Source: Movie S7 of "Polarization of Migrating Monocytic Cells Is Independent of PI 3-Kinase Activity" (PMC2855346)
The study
The authors use human monocytic THP-1 cells carrying an added receptor, the α2A-adrenoceptor, to study how cells migrate towards an attractant, where receptors and PI 3-kinase signalling are located, and how cells respond when the attractant source moves.

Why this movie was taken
It is the inhibitor-treated counterpart of a control movie. Cells were pretreated for 10 min with 100 nM wortmannin, a PI 3-kinase inhibitor, then exposed to the receptor agonist UK 14'304 (300 nM) from a micropipette whose position is changed during the experiment. Live confocal imaging, 63× magnification, one frame every 5 s; no clock or scale bar is seen in the frames checked. Labelled views: PH (red), PH-PKB-mCherry, a probe that binds PIP3, the PI 3-kinase product; YFP (yellow), the tagged receptor α2AAR-YFP/CFP; Phase, DIC images of cell shape; Ratio, false colour of red/yellow. The views seem to fill the screen one after another, beginning with PH and ending with Ratio; the order between is unsure.

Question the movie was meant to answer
With PI 3-kinase inhibited, how do cell shape, direction of movement and probe distribution behave when the pipette is placed and then moved?

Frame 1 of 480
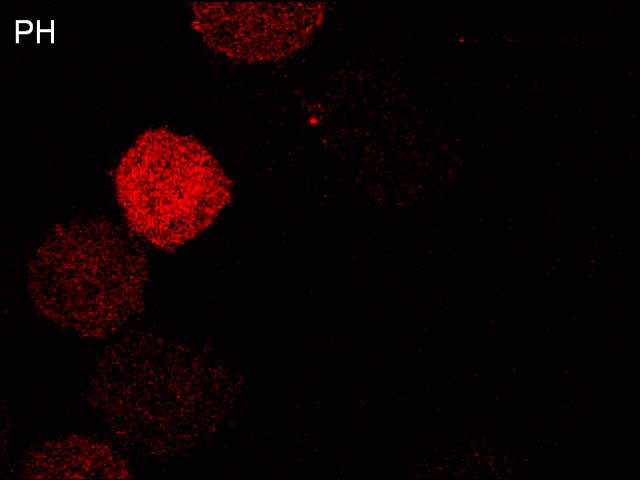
These THP-1 monocytic cells carry an added Gi-coupled receptor, the α2A-adrenoceptor, so UK 14'304 leaking from a pipette can act as an attractant. In leukocytes generally, such a receptor releases Gβγ, which activates PI 3-kinase, mainly the γ form, at the membrane facing the source. The PIP3 made there helps drive Rac and actin assembly, and so a leading edge. PH-PKB-mCherry reports this step by leaving the cytosol for PIP3-rich membrane. Wortmannin binds covalently to the kinase's catalytic subunit, so the experiment asks whether cells can still polarise, steer and re-steer when PIP3 production is blocked.

At the start, the cells show no sign of a PIP3-marked front. In the brightest cell the probe fills the cell body with no continuous rim or crescent, as expected of a cytosolic protein with little PIP3 to bind. The cells are mostly rounded and without an extended lamella, although the brightest has a blunt corner on one side that could be a small protrusion. Its dimmer neighbours probably express less probe, so brightness between cells does not measure PIP3. Unstimulated cells could look the same without inhibitor, so this frame is a baseline; the pipette is not visible in this channel.

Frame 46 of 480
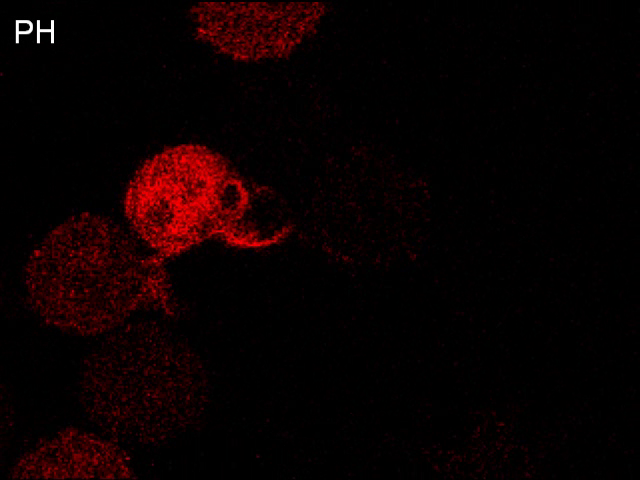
Despite wortmannin, the brightest cell has broken symmetry and is pushing out membrane on one side, so this dose has not abolished protrusion. A faint projection appears near its earlier blunt corner, rounds into a small lobe with a dark centre, then quickly extends into a long curved arm while the body hardly moves. Actin assembly through PIP3-independent Rac activation, or residual kinase activity, could drive this.

The dark-centred ring is probably a folded ruffle or macropinocytic cup, or a vacuole, which wortmannin can swell by also inhibiting Vps34. The arm and ring are about as bright as the cell body, so cytosolic probe in folded lamella may explain them; some PIP3 binding cannot be excluded without the ratio.

Late on, a wedge-shaped protrusion appears at the contact with the dimmer neighbour, on a similar side; which cell owns it is unclear. The very dim cell facing the arm becomes rounder and then shifts abruptly, by almost half its diameter within about 10 s. That is too fast for crawling, so something probably pushed or dragged it, and its new position says nothing about motility. A shared direction of protrusion hints at guidance, but the pipette remains unseen.

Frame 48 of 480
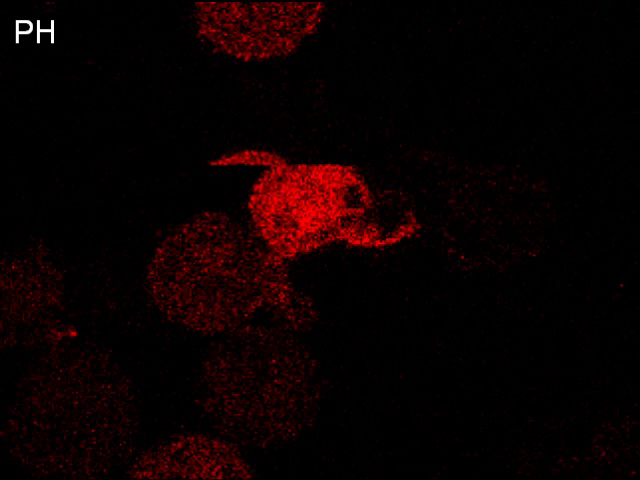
The cells keep their existing polarity over these few seconds, and none has migrated. Nearly all of them shift together by the same distance without changing their spacing, which is movement of the field, not chemotaxis. The shift came partway through a scan: the cell at the top of the view, scanned first, stays put, and the bright cell's sliced-off cap looks like a rearward protrusion but is not one.

With the shift allowed for, the bright cell's arm still points the same way and has barely lengthened, though it looks thicker and blunter toward its tip. The wedge beside the dimmer neighbour reaches slightly further and broadens, so actin-driven spreading probably continues there, although a small focus change could contribute. PH-PKB-mCherry still fills the cell body and arm without a distinct membrane crescent, giving no clear sign of renewed PIP3 accumulation. The field may have been moved to accommodate the pipette, but with the source unseen, re-steering cannot yet be judged.

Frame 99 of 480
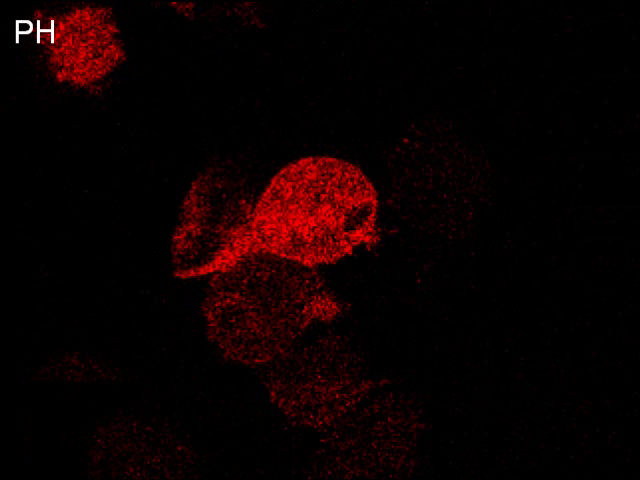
The bright cell has dismantled its old front and built a new one on nearly the opposite side, so wortmannin has not locked its polarity. It first spreads two limbs on the old side, and thin folds from them close around a gap. These limbs retract and the body rounds up. A thin fold then appears on the far side about 20–30 s before the end, is briefly lost from the section, and is followed by a broad lobe with a brighter edge. The lobe's sudden appearance coincides with a focus change, since the outlying cell's section shrinks by about 40% in the same step; the lobe was probably already growing out of focus. This is probably actin collapse at one site and regrowth at another, driven by PIP3-independent Rac activity or residual kinase.

PH-PKB-mCherry is no brighter in the new edge than in the body, so folded membrane could explain it, although weak PIP3 binding is not excluded. The dark hole stays on the old front side, favouring a vacuole or macropinosome over a fold.

The dimmer neighbour keeps a small remnant of its earlier protrusion on the old side. The very dim neighbour is thrown against the bright cell within about 10 s, too fast for crawling, so it was probably pushed. Without seeing the pipette, the reversal could be re-steering or random repolarisation.

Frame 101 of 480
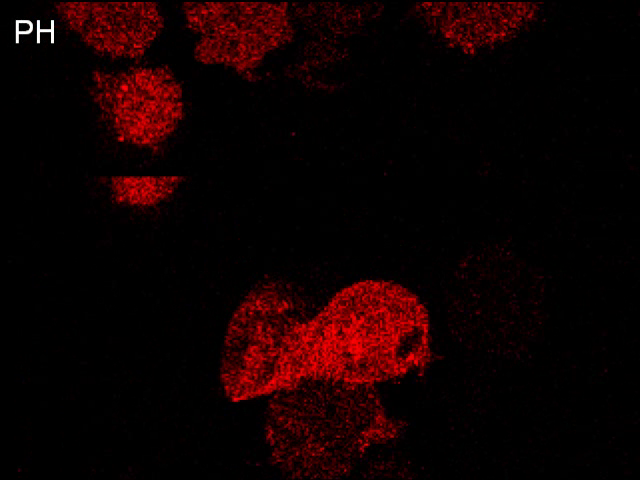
The bright cell is consolidating its new front rather than choosing another direction. Once the shared displacement of the field is allowed for, its body has barely moved and the lobe's tip is almost where it was. The lobe's outer margin has edged forward slightly, its formerly dim interior now holds more PH-PKB-mCherry, and the neck joining it to the body has broadened. Cytoplasm is probably flowing into a thickening lamella, perhaps pushed by rear contraction, although a focus change could add to this.

As the lobe fills, its bright lower edge blends into similarly bright cytoplasm and its outer margin shows no continuous probe crescent. That favours local thickness over PIP3 enrichment. The dark vacuole or macropinosome stays at the old front, and the dimmer neighbour keeps its opposing protrusion.

The field was moved mid-scan, which images the outlying cell twice and brings others into view; it may accompany pipette repositioning, but the source is unseen.

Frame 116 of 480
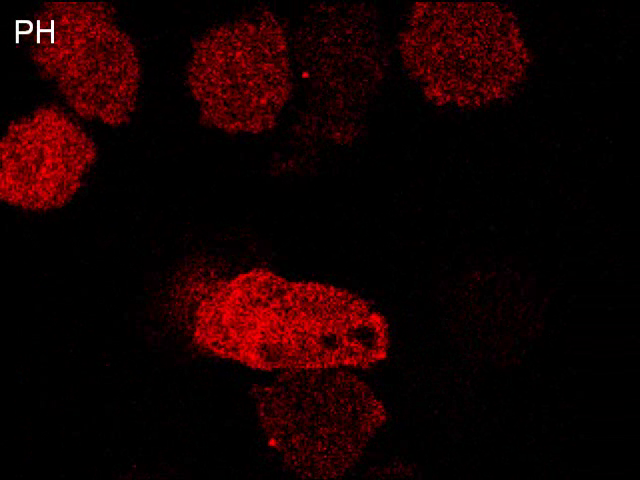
The bright cell now turns its reversed polarity into forward movement, so wortmannin-treated cells can do more than protrude. Its lobe first thickens and merges with the body; then the old-front end, now the rear, moves in steadily while nearby cells hold position, probably through myosin contraction.

The leading margin stalls at first. Then a thin arc appears ahead of it within seconds, brightens, and becomes a diffuse skirt as the main front advances. This is probably a ruffle or lamella joined to the cell outside the focal plane. Its PH-PKB-mCherry signal stays below that of the body, and the main front has no lasting rim, so PIP3 enrichment remains unsupported. Several dark vacuoles are carried near the rear, possibly macropinosomes or wortmannin-swollen endosomes.

The dimmer neighbour draws its opposing protrusion back to a blunt corner. The rounded outlying cell jumps over half its diameter in seconds, too fast for crawling; flow or contact probably displaced it. With the pipette unseen, directed steering remains unproven.

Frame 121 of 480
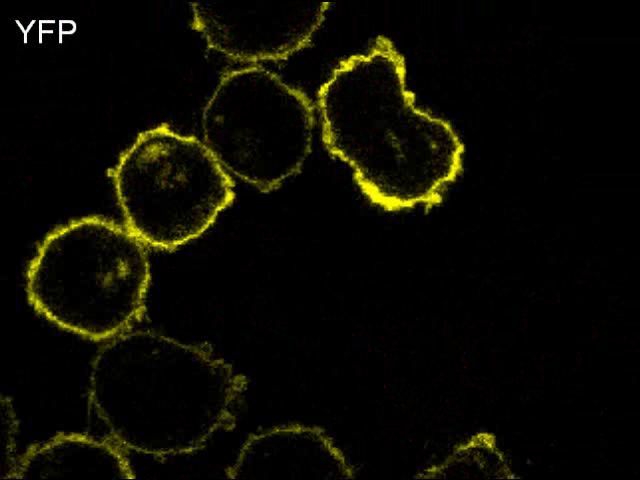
Just before the view switches, the bright cell fills its new front. The faint skirt ahead of it becomes a broad lobe almost as bright as the body, with a waist behind it and the vacuoles still at the rear. Neighbours keep similar sizes, so cytoplasm probably flowed into the lamella, perhaps with a small focus change. PH-PKB-mCherry fills the lobe without a rim, giving no sign of PIP3 enrichment.

The YFP view then shows α2AAR-YFP/CFP outlining each cell. The different cell arrangement and the clip's length suggest the recording has restarted, so this is not a response. The receptor surrounds the whole circumference, so cells could sense agonist from any side; expression differs between cells. Inner patches are probably Golgi or endosomal receptor. One indented cell has a thick, bright patch of margin, and a dimmer cell is ruffled on one side; folded membrane could explain both without receptor clustering.

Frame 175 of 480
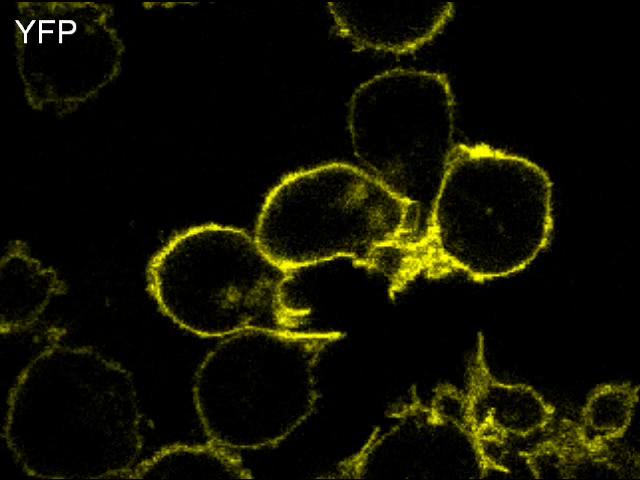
Wortmannin-treated cells polarise toward a common region here, so PI 3-kinase inhibition has not abolished directional protrusion. The cell at the lower edge opens into ruffles first; over about two minutes the chain of cells across the gap follows, each extending folds into the shared empty space. The dim cell between the middle and indented cells tapers into that space, while another dim cell loses its ruffles and rounds. The indented cell first rounds up. It then shifts by almost half its diameter within about 10 s, too fast for crawling and so probably dragged or pushed, and protrudes on its gap-facing side. This convergence and staggered timing suggest agonist spreading from a nearby pipette, still unseen, though cell contact could contribute.

α2AAR-YFP/CFP stays around the sides and rear of polarised cells. Its bright fronts probably reflect folded, overlapping membrane rather than receptor recruitment.

The sequence matches the PH view, confirming replay. Receptor lining the ring and arm now favours a ruffle or macropinocytic cup over an internal vacuole, and the left cell probably owns the wedge. The arm-bearing cell's internal receptor patch ends nearer the front, perhaps as Golgi or endosomes reorient. The late common displacement is field movement.

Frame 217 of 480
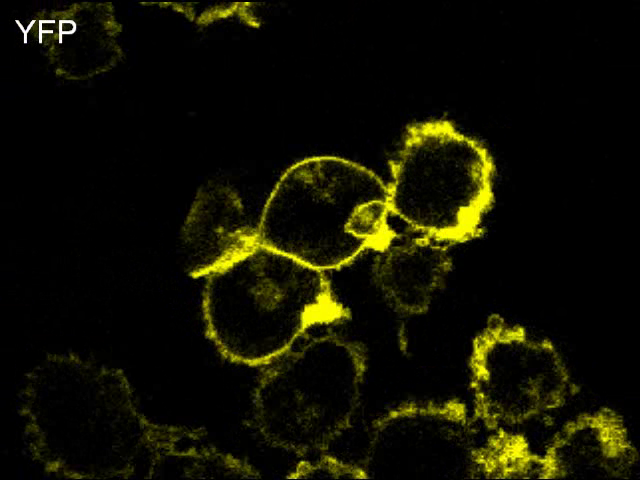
The wortmannin-treated middle cell, the one that reversed in the PH view, collapses its gap-facing front before building the opposite one. Its limbs and folds first enclose a space, then retract over about 45 s as it rounds up. A thin receptor-lined fold then appears at the corner touching the left cell, and a broad lobe shows there some 20 s later. The lobe's abrupt appearance coincides with a focus change that shrinks its neighbours' outlines, so it probably grew out of section first. α2AAR-YFP/CFP is faint across the lobe and bright only at its folded edge, so nothing here suggests that receptor accumulation sets the new front. The inner receptor patch, probably Golgi or endosomes, leaves the old front before the lobe forms.

The left cell withdraws to a compact, receptor-bright knot still facing the gap. This disagreement between neighbours weakens the case for a shared re-steering cue.

Early on, the right-hand cell bends and jumps by more than its own diameter within about 10 s, and the very dim cell vanishes from its place; a dim cell later emerges on the gap side. This is far too fast for crawling, so both were probably pushed from outside.

The receptor-lined ring persists inside the middle cell's outline, which now favours a macropinosome or deep membrane infolding over the open cup I suggested earlier.

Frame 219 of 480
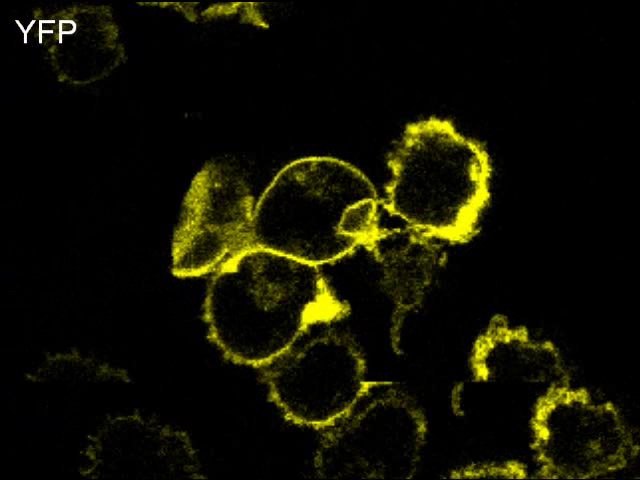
The middle cell extends its new front and begins to part from its neighbour at the rear. Its lobe reaches slightly farther from the body, and α2AAR-YFP/CFP now shows across much of it and along the outer edge, with darker pockets between. The lobe is probably thickening and ruffling, bringing more receptor-bearing membrane into the optical section. Its neighbours' sections shrink by only about 6% in this step, so a small focus change could contribute. This matches the lobe filling seen with PH-PKB-mCherry and needs neither receptor recruitment nor PIP3 enrichment.

At the rear, the bright remnant of the old front thins, and a gap crossed by fine strands widens beside the right-hand cell. The strands are probably adhesive tethers or retraction fibres. The gap opened in the same step that the focus changed and both outlines shrank, so it is not yet secure evidence of rear release.

The left cell keeps its knot toward the gap. The apparent round cell beneath it joins two cells, because the field moved mid-scan; it is not a shape change. The pipette remains unseen.

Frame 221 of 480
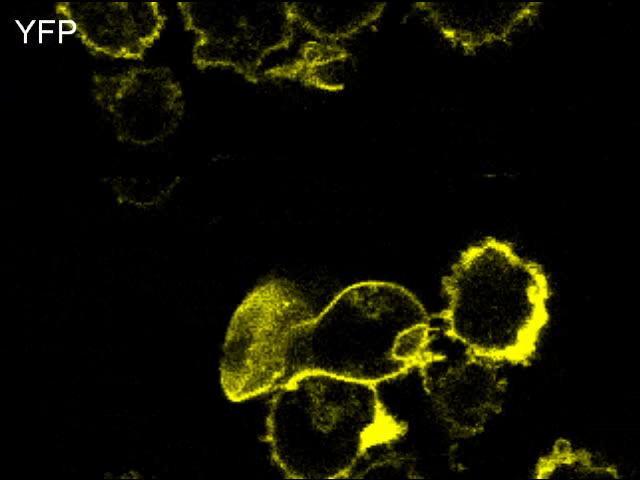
The middle cell joins its new front more openly to its body while its rear lets go of the neighbour, so protrusion and release advance together within a single 5 s step despite wortmannin. Allowing for the field displacement, the lobe's leading edge and the receptor-lined ring shift slightly away from the right-hand cell. The receptor-marked line between lobe and body gives way to a broad neck, matching the neck broadening seen with PH-PKB-mCherry and confirming that the lobe belongs to this cell. α2AAR-YFP/CFP becomes more even across the lobe, probably as the lamella flattens across the optical section.

At the rear, the gap widens and one strand now ends freely, so a tether has probably detached or left focus. Myosin contraction could be pulling it.

The dim cell on the gap side broadens and its thin tail nearly disappears, through retraction or a focus change. The left cell keeps its knot toward the gap, so the neighbours still disagree about direction.

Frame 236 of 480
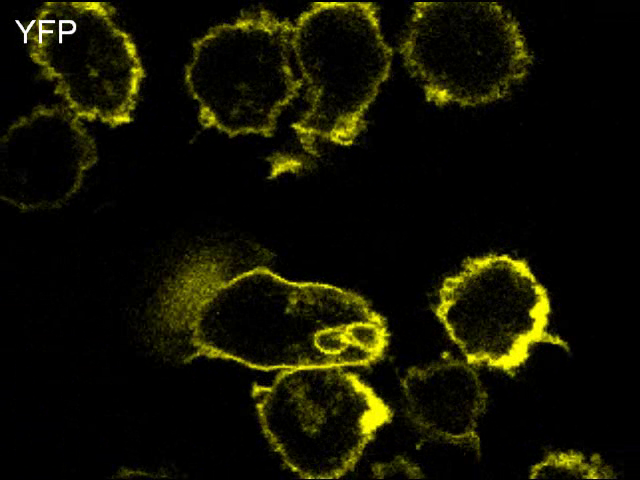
Over about 45 s, the middle cell completes a crawling cycle despite wortmannin. Its lobe fills with cytoplasm until the cell is one elongated body, then its rear draws in while the right-hand cell hardly moves and keeps its size. The tether between them thins and disappears, so adhesion release, probably pulled by myosin contraction, accompanies rear retraction.

A faint receptor-positive arc then appears ahead of the main front, brightens within about 10 s and broadens into a skirt that meets the body. α2AAR-YFP/CFP is clear there, supporting a plasma-membrane lamella attached out of focus. Its brightness probably reflects membrane lying tangential to the section, not receptor recruitment.

The rear ring gains internal membrane and becomes two adjoining rings, suggesting dividing or folding macropinosomes, though a deep infolding remains possible.

The left cell's knot flattens against its margin, as its front on the old gap side withdraws further. The field shift has brought another cluster into view, beyond the new front rather than across the old gap. One of its cells rounds while its neighbour tapers, with ruffles, into the space on the middle cell's new side. That could mean a shared cue, but its earlier polarity was not seen and the pipette is not visible.

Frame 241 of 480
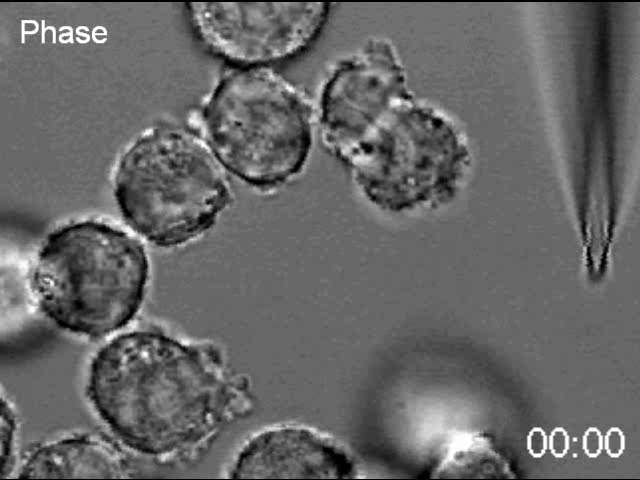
In its last YFP frames, the middle cell turns its faint skirt into a true front: receptor-bearing membrane there brightens into a thick, ruffled lobe with a waist behind it. This repeats the filling seen with PH-PKB-mCherry, so cytoplasm has probably followed the membrane forward, although some of the brightening may come from focus. In the cluster beyond this new front, the separate bright patch joins the tapered cell, so it was probably the tip of that cell's protrusion.

The DIC view then restarts at 00:00 and finally shows the pipette, its tip on the open side of the gap. In this replay of the same sequence, most cells are still round, while one near the lower left already has ruffles facing the gap, through early agonist leakage or spontaneous activity. The convergent protrusions described earlier therefore probably pointed toward the source, which strengthens the case for initial guidance despite wortmannin. Whether the middle cell's reversal is re-steering depends on where the pipette moves next.

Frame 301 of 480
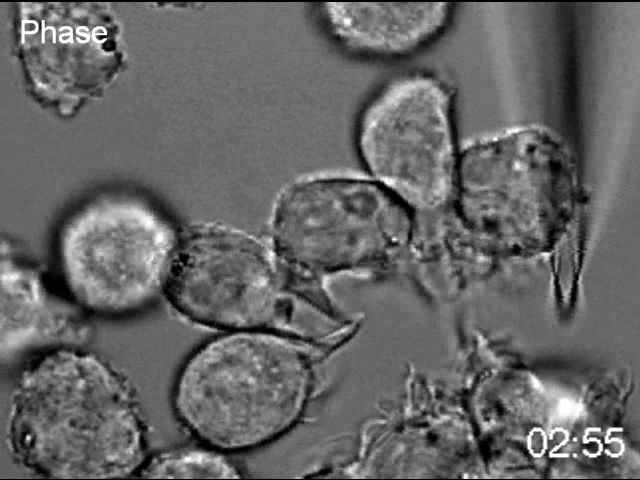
The cells steer their protrusions toward the agonist source despite wortmannin. While the pipette is still at its starting place, thin folds already appear on the gap-facing side of the chain at 00:35–01:00, folds grow on the cell nearest the tip, and the two-lobed cell smooths into one oval. From 01:05 to 01:30 the pipette sweeps into the gap across the oval cell. That cell moves with the shaft by almost half its diameter in about 10 s, so it was probably dragged rather than crawling. By 02:25 ruffles converge on the tip, the middle cell elongates, the dim cell beside it tapers toward the tip and cells across the gap send up spiky folds. This probably reflects Gi signalling driving actin through a PIP3-independent or wortmannin-resistant route.

The early-ruffled cell instead smooths, tapers and then rounds, so responses differ. The middle cell's ring is visible near its front, consistent with macropinocytosis.

The first folds therefore formed with the source at its starting place, and the strong convergence followed its move into the gap. By 02:55 the tip is beyond the oval cell, but the chain's folds still mostly face its former site, perhaps because fronts persist or agonist lingers. Re-steering is only now being tested.

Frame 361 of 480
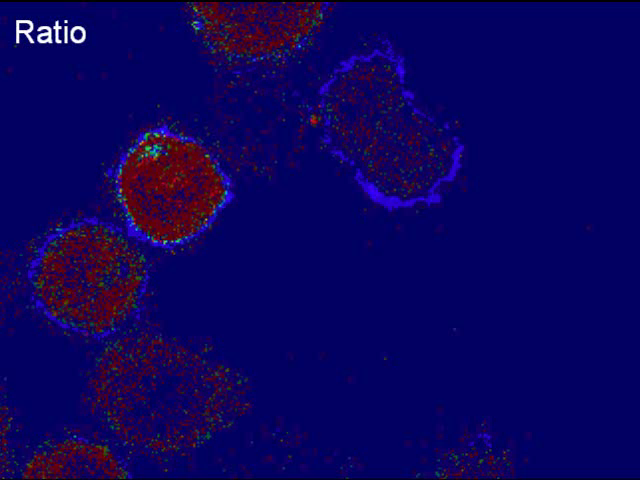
The middle cell re-steers toward the moved agonist source despite wortmannin. At about 03:05 the pipette is swept through the chain, bending the right-hand cell and shifting it by more than its diameter in about 10 s. The dim cell leaves its place in the same step and turns up beneath its neighbours; both were pushed, not crawling. By 03:20 the pipette is on the opposite side, but gap-facing folds persist. They shrink by 03:50 and the chain cells are compact by 04:20, when the middle cell's first thin fold shows on the pipette side. A focus change at 04:40 then reveals a broad thin lamella there, and by 05:20 the cell is elongated with a diffuse skirt in front and its ring at the rear. The reversal I called possibly random is therefore probably re-steering, with old actin fronts collapsing before a new one forms.

Responses are uneven: the left cell builds no comparable new front. Cells across the gap lose their spiky folds, consistent with falling agonist there. A cell beyond the pipette extends a fold toward it from 04:10, but its earlier polarity was out of view. The outlying round cell moves only when the shaft pushes it.

The Ratio view then restarts with the unpolarised cells. PH-PKB-mCherry dominates the cytosol and receptor dominates the rim, so this baseline shows no probe-rich membrane crescent that would suggest PIP3.

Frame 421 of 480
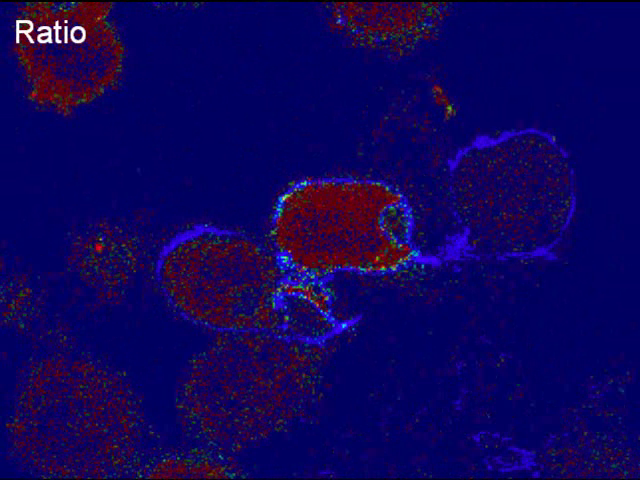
The wortmannin-treated cells build gap-facing fronts without visibly moving PH-PKB-mCherry to the membrane there, weakening the PIP3-binding alternative I kept open for the arm. The middle cell's first fold and tuft, the indented cell's loop and thickened margin, the left cell's folds and the spiky folds across the gap are all receptor-dominated. Mixed and probe-dominated patches appear once the arm fills, probably as cytosol between overlapping membranes. The ratio alone could miss weak PIP3 under abundant receptor.

The middle cell then shortens its arm and becomes blunt, while two cytosol-filled limbs flank the receptor-lined ring. This suggests a cup closing or already closed. In macrophages and Dictyostelium such cups are usually PIP3-rich; here no consistent probe rim lines it.

A wedge-like front with some probe-filled cytoplasm lies between the middle and left cells and still faces the gap. The fronts therefore persist mainly on that side, with no opposite one yet.

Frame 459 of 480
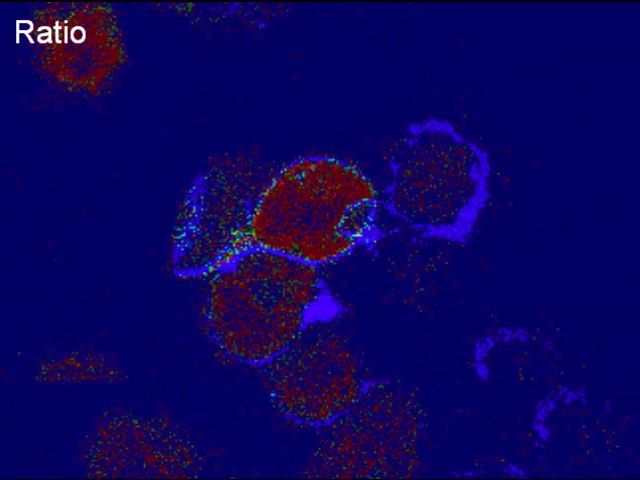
The middle cell shuts down its gap-facing front and then builds one toward the relocated pipette, and neither step visibly recruits PH-PKB-mCherry to the membrane. It first spreads a probe-filled limb into the wedge, while thin receptor-dominated folds bound a gap beneath it. Within tens of seconds that limb withdraws, the folds shrink and the cell rounds up.

Only then does a small mixed fold show on the opposite side, followed some 20 s later by a broad lobe. The lobe's sudden appearance coincides with a focus change, so it probably expanded outside the section first. Its outer edge is receptor-dominated and its interior mixed, with probe-rich specks mainly at the neck, where cytoplasm probably enters. PIP3-independent Rac activity, or residual kinase below what this ratio detects, could drive the switch. The receptor-lined ring survives at the new rear.

The limb's continuity with the middle cell shows that this cell owns at least part of the wedge I assigned to the left cell. The left cell's folds collapse into a receptor-rich knot still facing the gap. The right-hand cell, shoved against the middle cell by the passing pipette, stays compact and ends with a thickened margin away from the new front, so re-steering remains uneven.

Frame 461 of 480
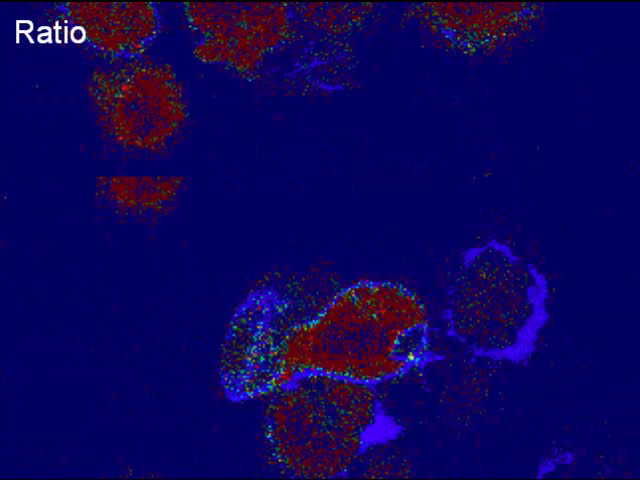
The middle cell consolidates its new front by feeding cytoplasm into it, while its membrane edge still shows no sign of PIP3 enrichment. With the field displacement allowed for, its lobe edges slightly further from the right-hand cell. The speckled boundary between lobe and body gives way to a broad, tapering neck filled with PH-PKB-mCherry. The lobe becomes more uniformly receptor-dominated with scattered mixed pixels, as expected of thin, ruffled membrane enclosing little cytosol. Probe enters as a continuous tongue from the body instead of lining the leading edge, which fits bulk flow, perhaps pushed by rear contraction.

The body's centre also shows a speckled zone of missing ratio, probably because receptor signal there is too low or focus has shifted; it need not mean probe loss. At the rear, the gap to the right-hand cell widens and a receptor-rich spike ends freely, consistent with tether release. One mixed spot on the ring is too isolated to indicate PIP3. The left cell keeps its gap-facing knot, so re-steering remains uneven.

